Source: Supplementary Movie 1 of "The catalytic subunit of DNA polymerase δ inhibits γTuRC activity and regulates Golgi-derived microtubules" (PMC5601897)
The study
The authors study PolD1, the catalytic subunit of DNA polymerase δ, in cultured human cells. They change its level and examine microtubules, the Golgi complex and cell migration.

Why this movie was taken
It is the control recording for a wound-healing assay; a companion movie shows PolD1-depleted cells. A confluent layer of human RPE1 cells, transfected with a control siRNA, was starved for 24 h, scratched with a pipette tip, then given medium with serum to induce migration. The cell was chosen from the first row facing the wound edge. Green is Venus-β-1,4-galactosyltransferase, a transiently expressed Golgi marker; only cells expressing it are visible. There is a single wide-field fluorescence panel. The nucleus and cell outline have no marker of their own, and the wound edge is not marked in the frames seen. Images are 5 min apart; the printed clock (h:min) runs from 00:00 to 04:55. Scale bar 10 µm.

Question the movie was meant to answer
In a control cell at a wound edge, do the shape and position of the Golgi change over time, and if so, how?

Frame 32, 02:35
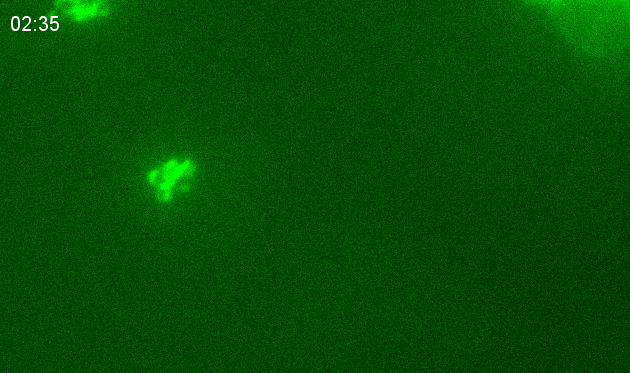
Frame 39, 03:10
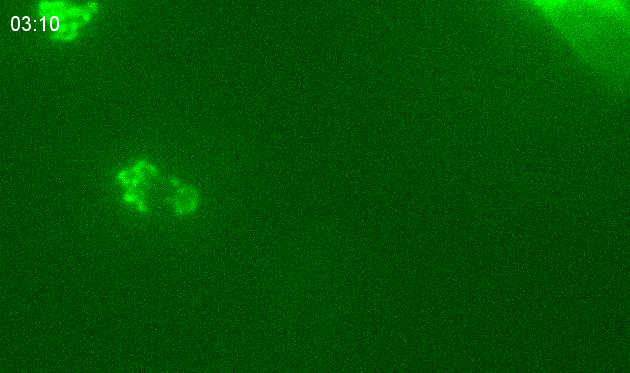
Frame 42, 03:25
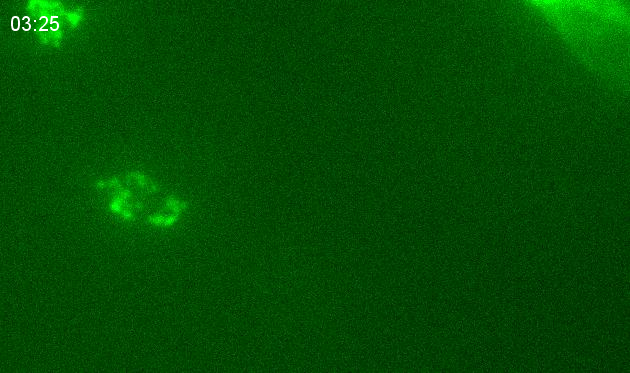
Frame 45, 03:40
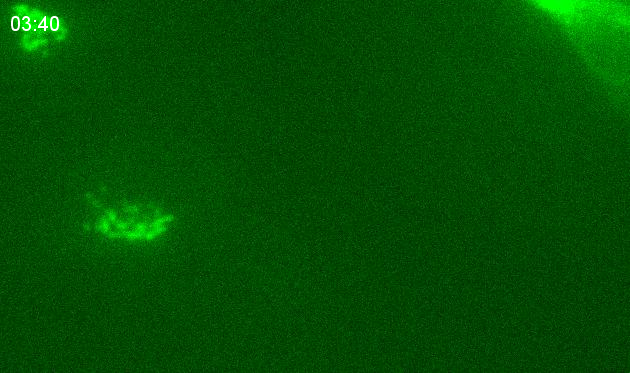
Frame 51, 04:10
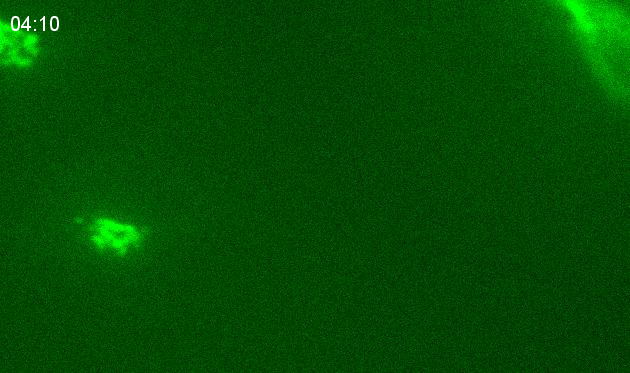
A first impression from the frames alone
The Golgi stretches front-first into two lobes with no visible bridge, then rejoins within about 30 min. Seen: a dim loop emerges behind the dense mass at 02:45. The front advances while the rear barely moves, and a gap separates them at 03:05-03:25. The lobes then travel together and form one continuous border by 03:40. Established: Golgi ribbons in migrating cells loosen in order to reposition, and severed stacks can relink. Inference: a control cell may pass through a brief, near-complete ribbon split whose halves still move as a unit. Coupling could then come from a shared microtubule array or centrosome rather than membrane continuity. If control cells do this spontaneously, a single fixed time point could score a normal Golgi as fragmented, which matters for comparison with PolD1-depleted cells.

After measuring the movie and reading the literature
Golgi splits in two while repositioning, then rejoins
In one normal cell beside a wound, the Golgi opens into two visible pieces for about half an hour and closes up again nearer the wound; the paper itself reports and pictures this as the fragmentation step of Golgi reorientation.

What could not be tested comes first: with one Golgi colour, one focal plane and one complete control cell, neither membrane severing, nor what holds the lobes together, nor how often this happens can be settled.

The first reader saw a control cell's Golgi stretch toward the wound, open into two lobes and close. In this one cell the pixels bear it out. The Golgi becomes two large objects only in frames 37-42 (03:00-03:25), the smaller holding about 30% of the segmented signal, and a relative measure picks the same frames. The lobe centres move from 4.9 to 8.2 µm apart and back to 5.8 µm, with a clear gap of up to about 2 µm. The front advances while the trailing edge recoils by about 1.7 µm, then follows. Signal and sharpness hold, so focus loss and bleaching do not explain it.

Some measurements cut against the stronger wording. At a lower threshold the lobes are separate only in frame 40. Light in the gap is no more than the lobes' own blur would give, but that cannot exclude a thin tubule. The lobes travel together only roughly, and parallel motion could simply reflect the cell moving.

The event is not new. The source paper cites this very movie for it: reorientation "started with a slight Golgi fragmentation", after which fragments moved toward the leading edge side and reassembled. Figure 7b prints the same cell at 200 min (clock 03:20) in two lobes and compact at 300 min, as representative of 30 cells per condition. Figure 6 concerns fixed cells and nocodazole recovery. A 2025 study describes a dispersed intermediate followed by recovery in migrating HT1080 cells, and a review treats ribbon unlinking as part of directed migration.

The PolD1-depleted companion is said to mostly keep its structure. At the fixed threshold no second piece exceeds 11%, but by the relative measure its dimmer, beaded Golgi opens into two clusters in frames 62-66, less deeply than the control (valley 0.39-0.45 against 0.25-0.34). One cell per condition cannot establish a difference.

"Spontaneously" is also off: the cell was scratched and given serum to make it reorient. The caution that a fixed image could catch a control Golgi in this state follows from the paper's own account. A cell-cycle cause is unlikely: Golgi spreading in S and G2 is known in RPE1, but here it re-compacts without division. What remains is detail from one cell: the share, the duration and the rear recoil.

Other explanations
1. A ring or horseshoe-shaped ribbon opening up, with lobes still joined by thin or dim tubules. For: arc-and-hole shape in frames 41-43 and lobes connected at +30 except in frame 40. Against: no excess light in the gap, which does not exclude thin tubules. About 45% that continuity persists; compatible with the main explanation.

2. Turning or folding of an intact Golgi seen in projection. For: no z-stack. Against: segmented area grows from 50 to 71 µm2 with beads resolved. About 10%.

3. Focus drift, bleaching or display scaling. Against: sharpness and total signal hold; the Methods name a Nikon Ti-E-PFS stand. About 2%.

4. Cell-cycle spreading (S/G2) or pre-mitotic unlinking. For: RPE1 Golgi spreads in S/G2. Against: 24 h starvation, split about 3 h into the movie, re-compaction with no division seen. No cell-cycle marker. About 3%.

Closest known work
PMC5601897 (source, opened): nearest; same movie, same event, described and pictured. Left as new: only measurements from this one cell.

PMC12058119 (eLife 2025, opened): live HT1080 cells with mCherry-galactosyltransferase; Golgi becomes a dispersed intermediate and then restores its complete structure. Same sequence; different line, no two-lobe description in the passages read.

PMC6713163 (review, opened): ribbon unlinking accompanies directed migration and appears to be a prerequisite for centrosome repositioning (citing Bisel 2008, Hurtado 2011; originals not opened).

PMC7290758 (opened): live RPE1, Golgi compact in G1 and spread in S/G2; reversible but over the cell cycle.

PMC6464164 (abstract only): Golgi-centrosome proximity in RPE-1; not the same event.

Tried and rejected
Threshold artefact: rejected, as fixed and relative measures mark the same frames. Defocus, bleaching, duplicated frames: rejected. Bright out-of-focus bridge: no excess, but the prediction runs high and a thin bridge stays open. Neighbouring Golgi as a second control: unusable. Lobe motion as a test of coupling: not decisive, since cell movement could give parallel motion and some steps differ. My first comparison, that the depleted cell shows no comparable second piece, was narrowed: true only at the fixed threshold.

